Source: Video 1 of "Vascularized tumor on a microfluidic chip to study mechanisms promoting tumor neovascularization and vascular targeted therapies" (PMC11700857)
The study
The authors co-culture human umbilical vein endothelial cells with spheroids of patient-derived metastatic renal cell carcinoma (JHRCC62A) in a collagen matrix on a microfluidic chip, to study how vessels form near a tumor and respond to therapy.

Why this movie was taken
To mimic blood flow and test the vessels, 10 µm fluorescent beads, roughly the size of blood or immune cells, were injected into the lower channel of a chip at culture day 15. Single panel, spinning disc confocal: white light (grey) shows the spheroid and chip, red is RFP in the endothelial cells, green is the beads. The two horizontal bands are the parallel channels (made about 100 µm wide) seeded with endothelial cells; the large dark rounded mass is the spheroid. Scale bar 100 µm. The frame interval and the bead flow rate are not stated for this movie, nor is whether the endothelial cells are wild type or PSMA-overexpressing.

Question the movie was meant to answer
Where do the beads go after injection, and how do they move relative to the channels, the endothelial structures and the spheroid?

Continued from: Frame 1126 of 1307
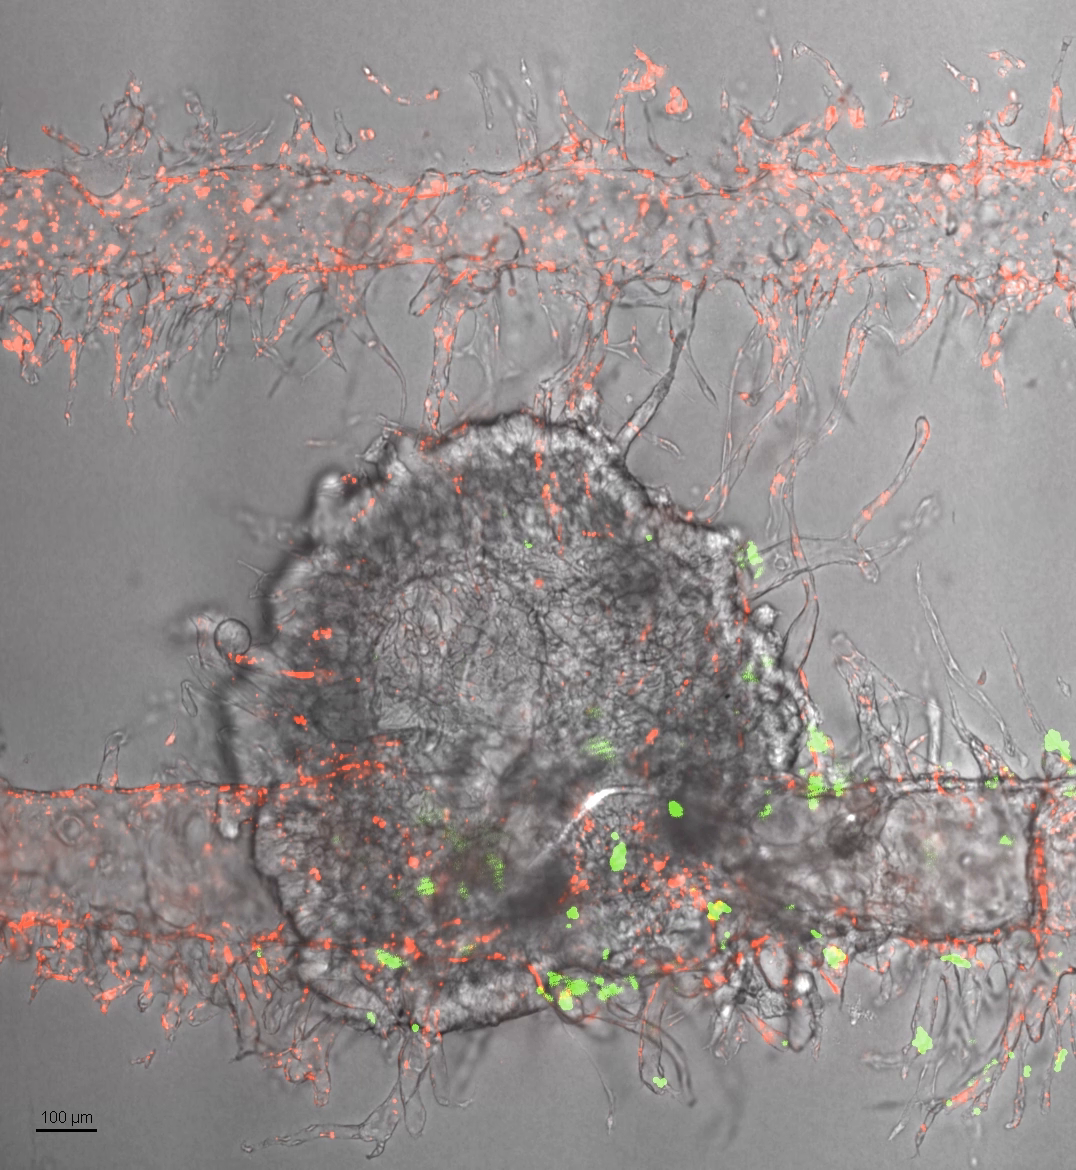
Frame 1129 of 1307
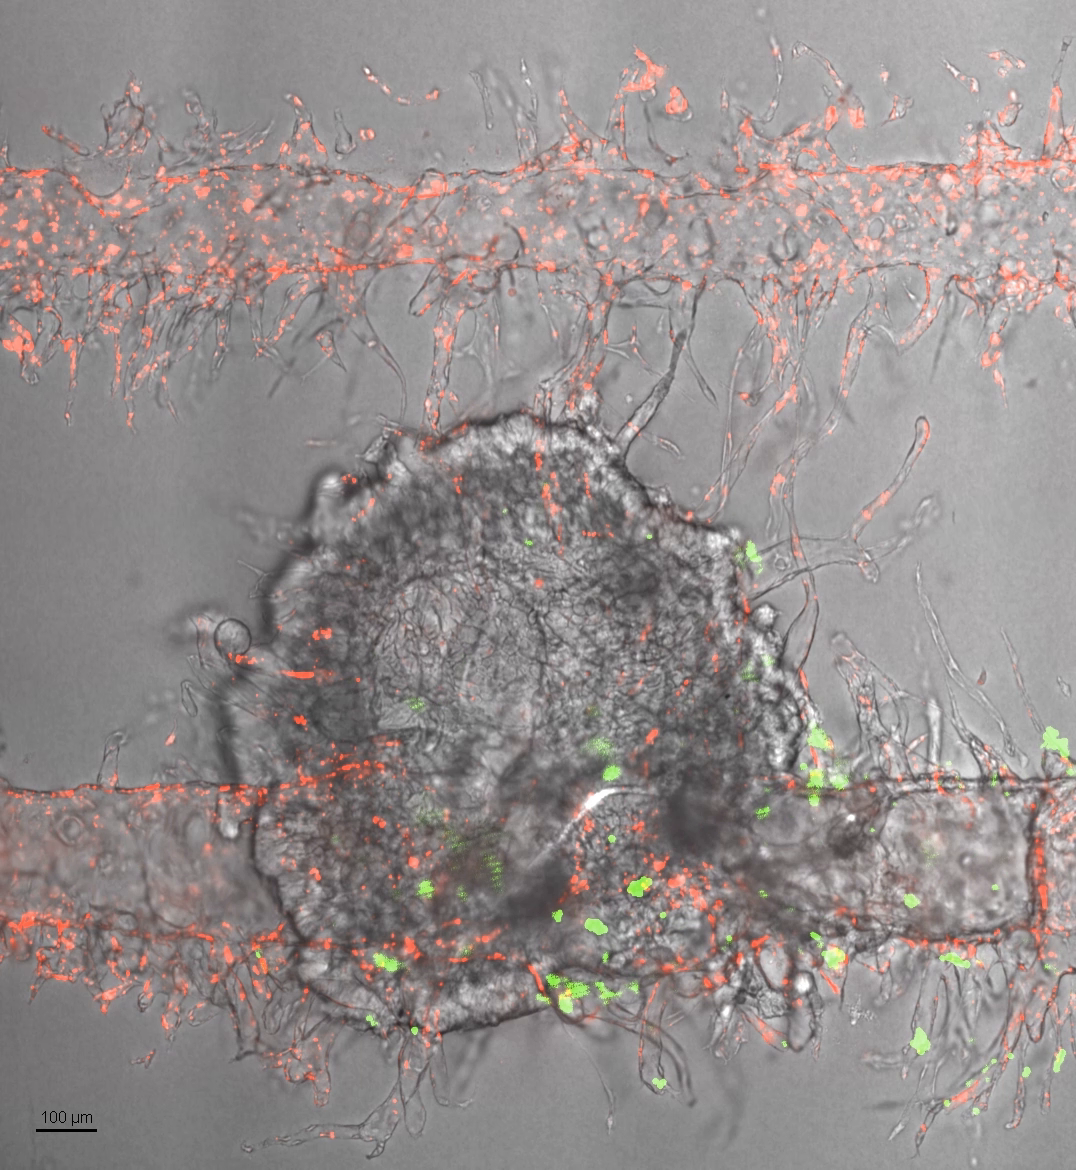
The lower channel's flow is fanning out where it runs under or over the tumor, rather than staying in parallel lanes. If I have matched the three aggregates correctly, each moves about 120 to 135 µm in these few frames. The one by the dark flank goes onward and toward the upper wall line, the middle one turns mostly across the channel toward the lower wall, and the trailing one leaves the RFP-positive cells at the lower flank and moves inward. Such diverging paths suggest that the lumen widens or recirculates beyond the probable narrowing, which would also explain why beads linger there. Swapped identities or differences in depth remain possible.

Another clump is now in the segment right of the tumor, near the lower wall, so aggregates keep arriving. A bead signal also appears in the mid-tumor, at unresolved depth.

The margin, lower-edge and sprout collections hold even as clumps move nearby, so they remain poorly flushed.

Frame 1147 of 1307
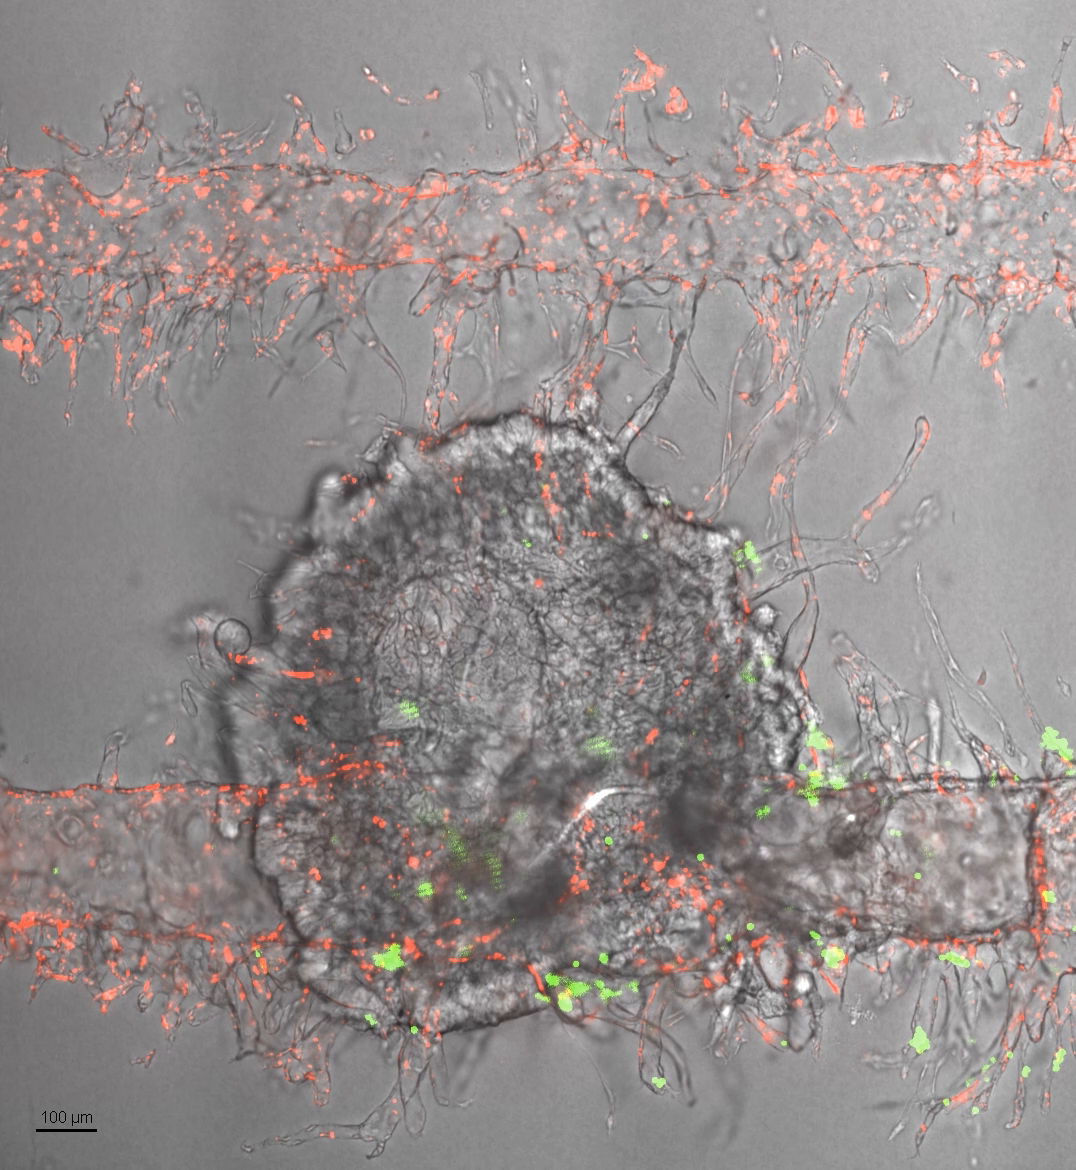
The lower channel's flow slows beyond the probable narrowing and drops an aggregate into a side trap. The sharp clumps over the tumor leave their places almost at once. A blurrier one, probably the middle or trailing aggregate, then drifts about 250 µm along the lower wall and merges with the collection at the tumor's lower left edge, which enlarges. It moves at less than half the earlier clump's peak speed, so this trap is fed directly from the lumen. That fits a wider space, though drag near the wall would also slow it.

A fainter, out-of-focus signal near the upper wall line creeps the same way, more slowly still, and fades. If it is the leading aggregate, it has changed depth, so the fanning I described is partly movement out of plane.

The right-hand segment loses its clump and carries mainly single beads, a few of which appear left of the tumor. The blurred mid-tumor signal strengthens, at unresolved depth. A bead also arrives at the tumor's upper right margin, beyond the cluster there, so something in that region still conducts beads. Other trapped collections mostly hold.

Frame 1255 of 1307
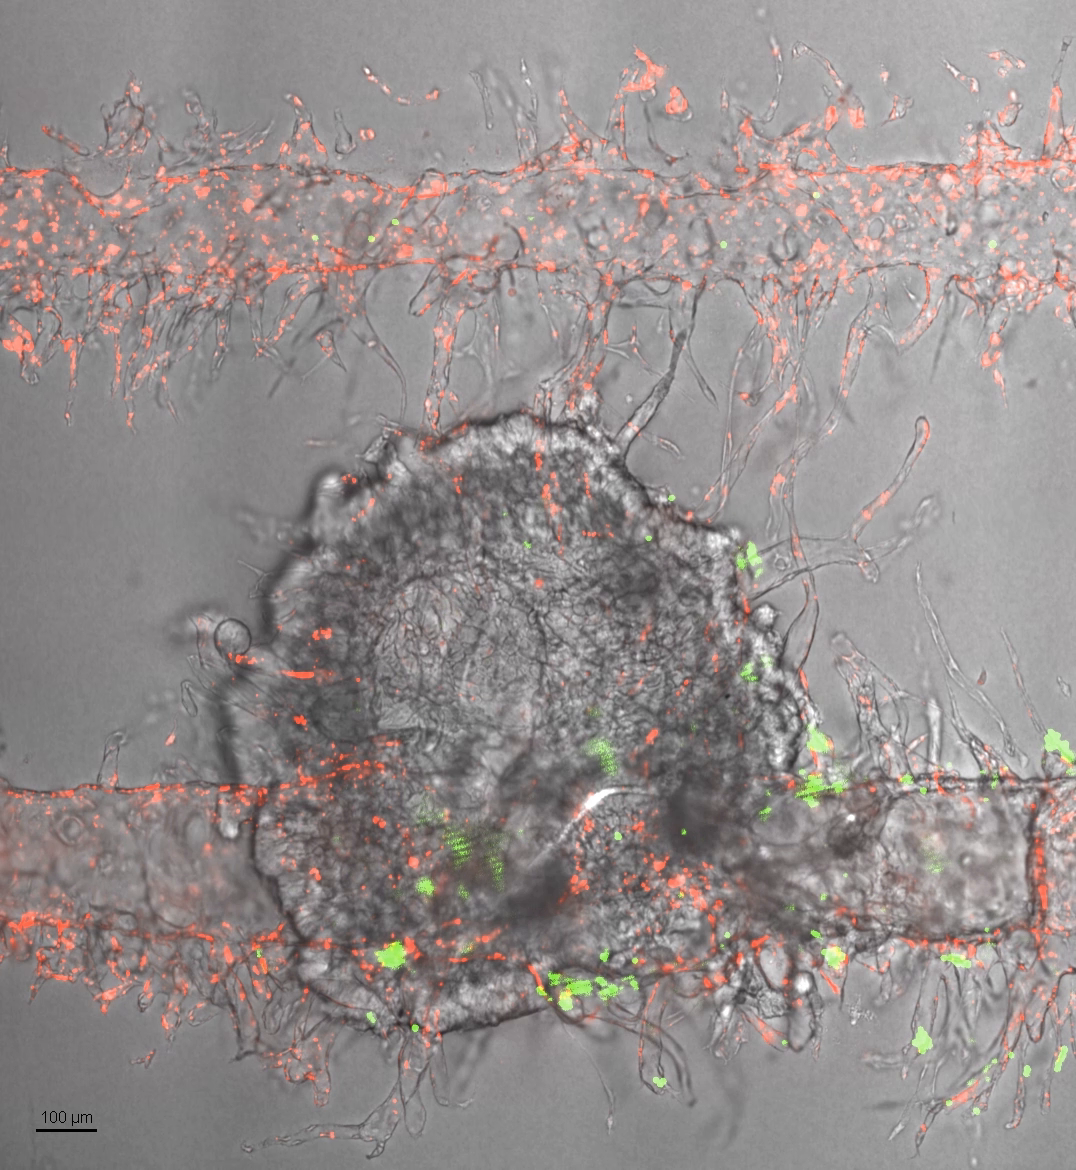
The lower channel is down to a light bead load, while the pockets around the tumor keep nearly all they caught. Mostly single beads and small clumps change place in the lumen. Held groups creep upstream and are pushed back near frames 1180 and 1228, so flow still comes in pulses. After the second pulse, one small clump runs from the right-hand segment past the tumor's dark flank, slows, crosses the upper wall line and merges with the blurred signal over the mid-tumor, which enlarges. That site is therefore a recess fed from the lumen, although its depth relative to the tumor is unresolved.

The other mid-tumor group shifts, returns, then disappears, so it was not firmly fixed. The lower-left aggregate stays where it merged, the sprout clumps hold, and the upper-wall junction becomes denser, as expected if these sites fill faster than they empty.

Single beads then enter the upper channel at its right end and run left at about 400 µm per three frames, and by the end about six separate beads lie there. None is seen crossing a sprout, so entry through shared ports is the simpler explanation.

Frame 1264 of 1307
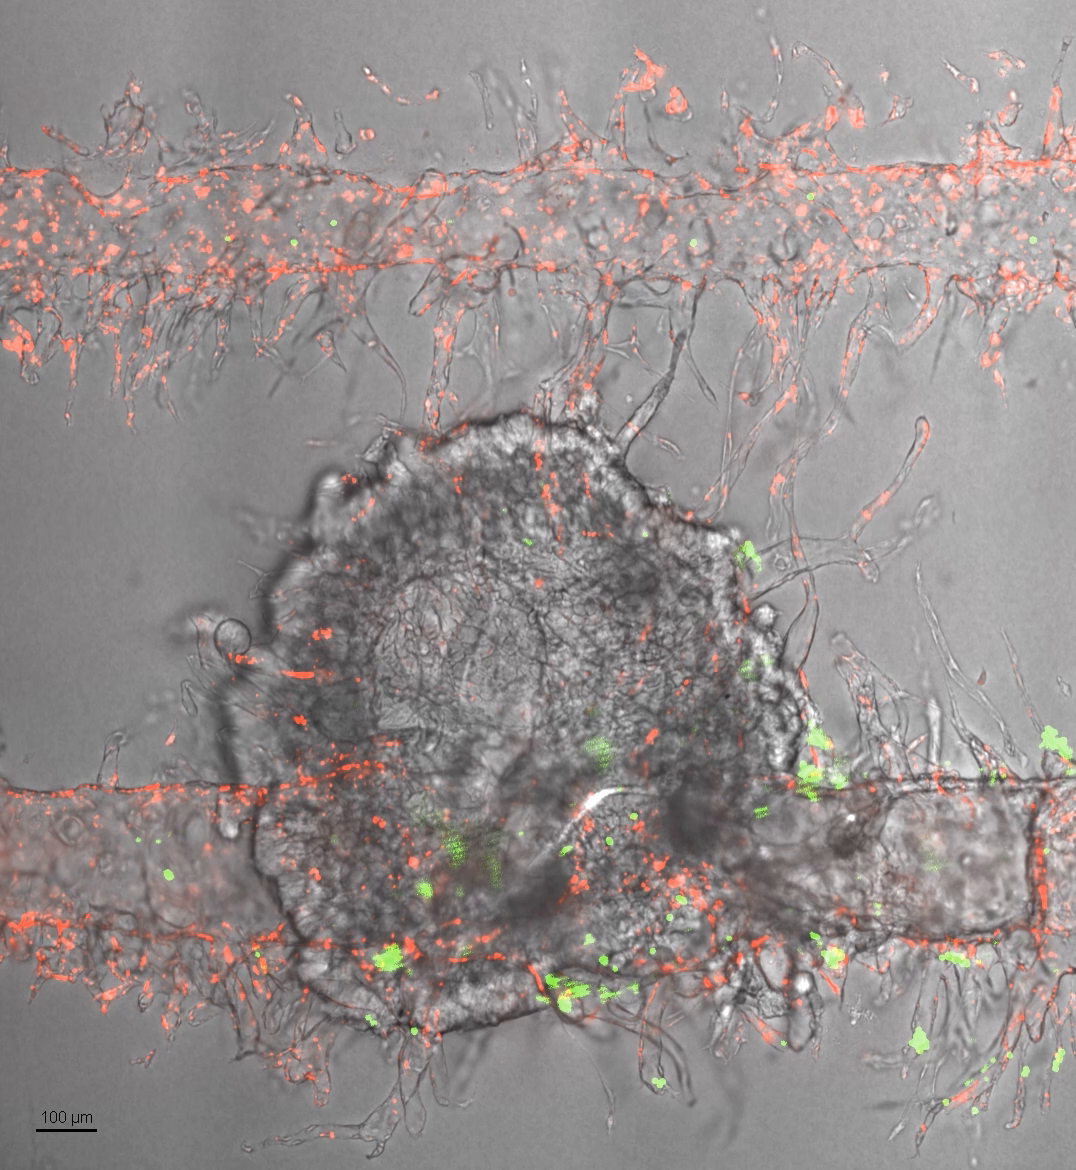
The lower channel receives a new burst of mostly single beads, ending the lull in delivery. Early on, only a few lie in the lumen where the tumor overlaps it; late in the interval roughly ten are scattered there, from the dark flank to the lower wall, and one bright bead with fainter ones appears left of the tumor. The segment right of the tumor stays nearly empty, so the beads probably cross it and the narrowing quickly, then slow and spread in a wider space. Release from nearby traps is possible, but the lower-edge collection looks undiminished.

Where the upper wall meets the tumor, the group rearranges into a tighter cluster without clearing, as loosely held beads would. The blurred mid-tumor signal persists but does not grow.

The upper channel reverses as this burst arrives: its beads first move about 210 to 270 µm left, stall, then return about 115 to 200 µm right, although the lower channel still runs left. The leftmost three still end about 100 to 145 µm left of their start, while those farther right end near or beyond theirs. A pressure rise in the lower channel that pushes the upper column back would fit, and no crossing is seen.

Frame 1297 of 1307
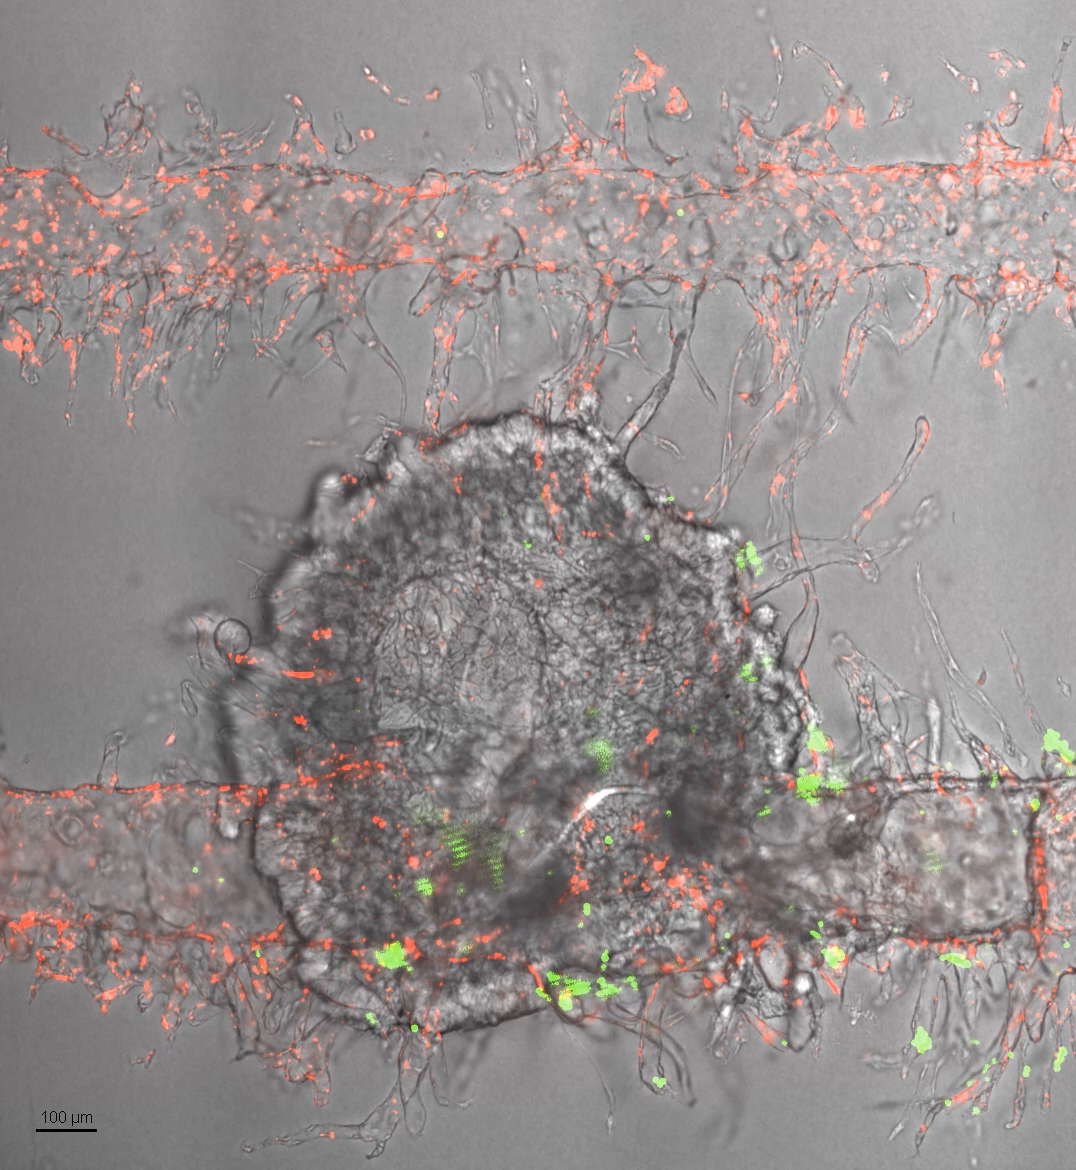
The lower channel flushes out most of the last burst early in this interval, then returns to sparse delivery. Of the roughly ten beads scattered through the lumen over the tumor, only a few remain after the first steps. The bright bead left of the tumor is gone, with two faint ones in that segment at the end. This rapid turnover supports open flow past the tumor, even where I suggested the space widens.

The lower-edge, lower-left and sprout collections hold almost unchanged, as do the blurred mid-tumor groups, so neither the burst nor its clearance disturbs them. One bead is again visible on the upper right margin, beyond the persistent cluster there, where I had seen one arrive earlier. It is probably the same bead returning to focus or position as flow settles, rather than a new arrival.

The upper channel resumes its leftward flow and also loses most of its beads, leaving about two, so beads there are in transit rather than stuck. No sprout crossing is seen.

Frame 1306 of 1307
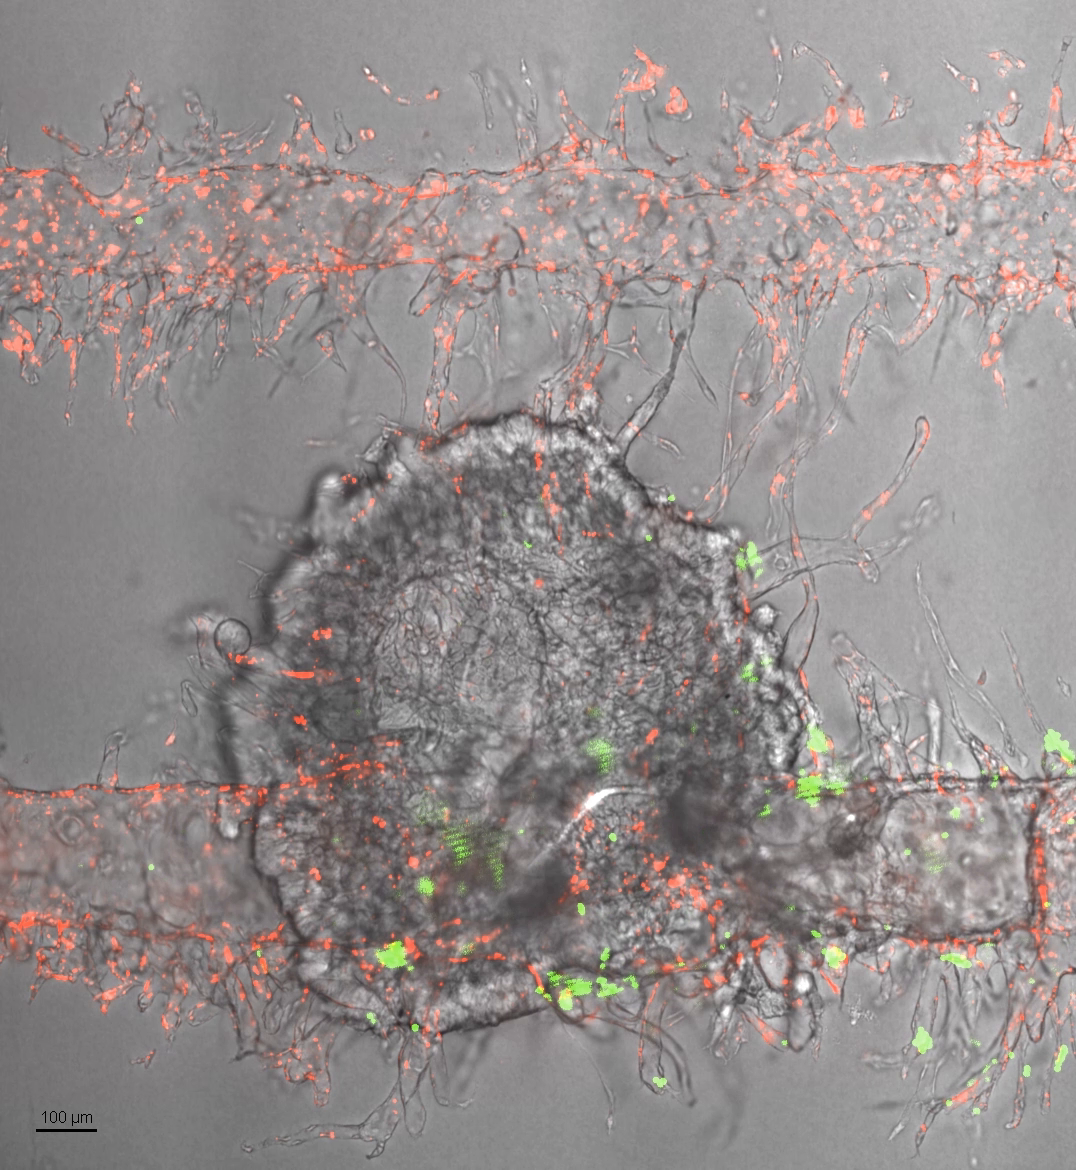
Both channels now carry single beads the same way, right to left, while the trapped beads stay put. In the lower channel, a bead beside the RFP-positive band drifts along the upper wall toward the tumor and about two more appear farther into the lumen. Those farther from the wall advance more, roughly 55 to 65 µm against 40 to 46 µm in three frames, as laminar flow with drag at the endothelium would produce. The beads still visible over the tumor are mostly long-held ones, so they say little about flow speed there.

In the upper channel, one bead, if matched correctly, travels nearly 900 µm over the interval while another leaves ahead of it. This far outpaces the lower-channel beads. The two channels are therefore not driven in step, perhaps because their ports have different pressures. The shared direction is compatible with parallel supply from the right, but the upper channel's earlier reversals during lower-channel surges point to pressure coupling as well. No sprout crossing is seen.

Margin, lower-edge and sprout collections hold, so the vessel lumen remains perfused while its side spaces are poorly flushed.

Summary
Endothelial cells had lined both channels and sprouted toward and away from the tumor by day 15 (frame 1), building a structure with an open lumen and poorly flushed side spaces. Beads occupied the lower channel on both sides of the spheroid by frame 166, so the tumor had not closed it. Collections built up in lower sprouts, along the tumor's lower edge and where the upper wall meets the tumor (frames 331-571). Some broke up or shrank (frames 511, 805), so adhesion was probably weak there; others persisted to the end.

Lower-channel beads always ran right to left, but flow waned and surged, most clearly near frames 262, 507, 775, 922 and 1070. Trapped groups crept upstream as it waned and were pushed downstream at each surge. Clumps sped up near the tumor's dark flank and then slowed (frames 1108-1147), suggesting a narrowing followed by a wider space. Upper-channel beads also ran left, but slipped back right during some lower-channel surges (frames 580, 817, 916-925, 1261-1264), so the channels are coupled by pressure. The grey and RFP layers repeat as a still picture, so the movie cannot say whether the endothelium moved. Without a frame interval, true speeds are unknown.

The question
The movie answers this partly. The lower channel clearly carries beads through the tumor region: frames 1108-1147 show the movement best, and frames 943 and 1147 show beads on the far side. Beads also enter or lodge at lower sprouts (frames 331-1306), which suggests lumens at least 10 µm wide, and collect at the tumor's edge and right margin (frames 454-1306). A few leave the channel's line within the tumor's outline: a clump enters a mid-tumor recess (frames 1231-1255), and several beads follow one path over the left mid-tumor (frames 439-1099). Their depth is unresolved, so entry into the tumor itself is not shown. Upper-channel beads that could be followed entered at the field's right end (frames 166, 1234) and none crossed a sprout, so ports probably explain them. No obvious spread through open collagen is visible, though this does not test leakage of smaller molecules.

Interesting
1. Beads move up just inside the tumor's right margin (frames 109-118, 928-934), the last joining a cluster well above the lower channel's wall. This could be a peritumoral vessel, a space through the tumor or a gap between tumor and collagen. I am confident of the movement, not of what lines the route. Confocal stacks with CD31 and collagen staining, plus bead tracking in depth, would distinguish them.

2. Retention is uneven: several lower-channel sprouts and the tumor junction hold beads, whereas upper-channel sprouts show no lasting collections. This could reflect blind lumens, local adhesion or simply bead dose. I am fairly sure of the pattern, less of the cause. Injecting the upper channel, reversing flow and comparing passivated beads would test these.

3. By the scale bar, the lower channel is about 250 µm wide and the upper about 160 µm, against the nominal 100 µm. Endothelial or tumor remodeling might enlarge them, but casting or swelling could too. I trust the rough widths, not the cause. Measuring channels from seeding to day 15, with and without tumor or a matrix metalloprotease inhibitor, would help.

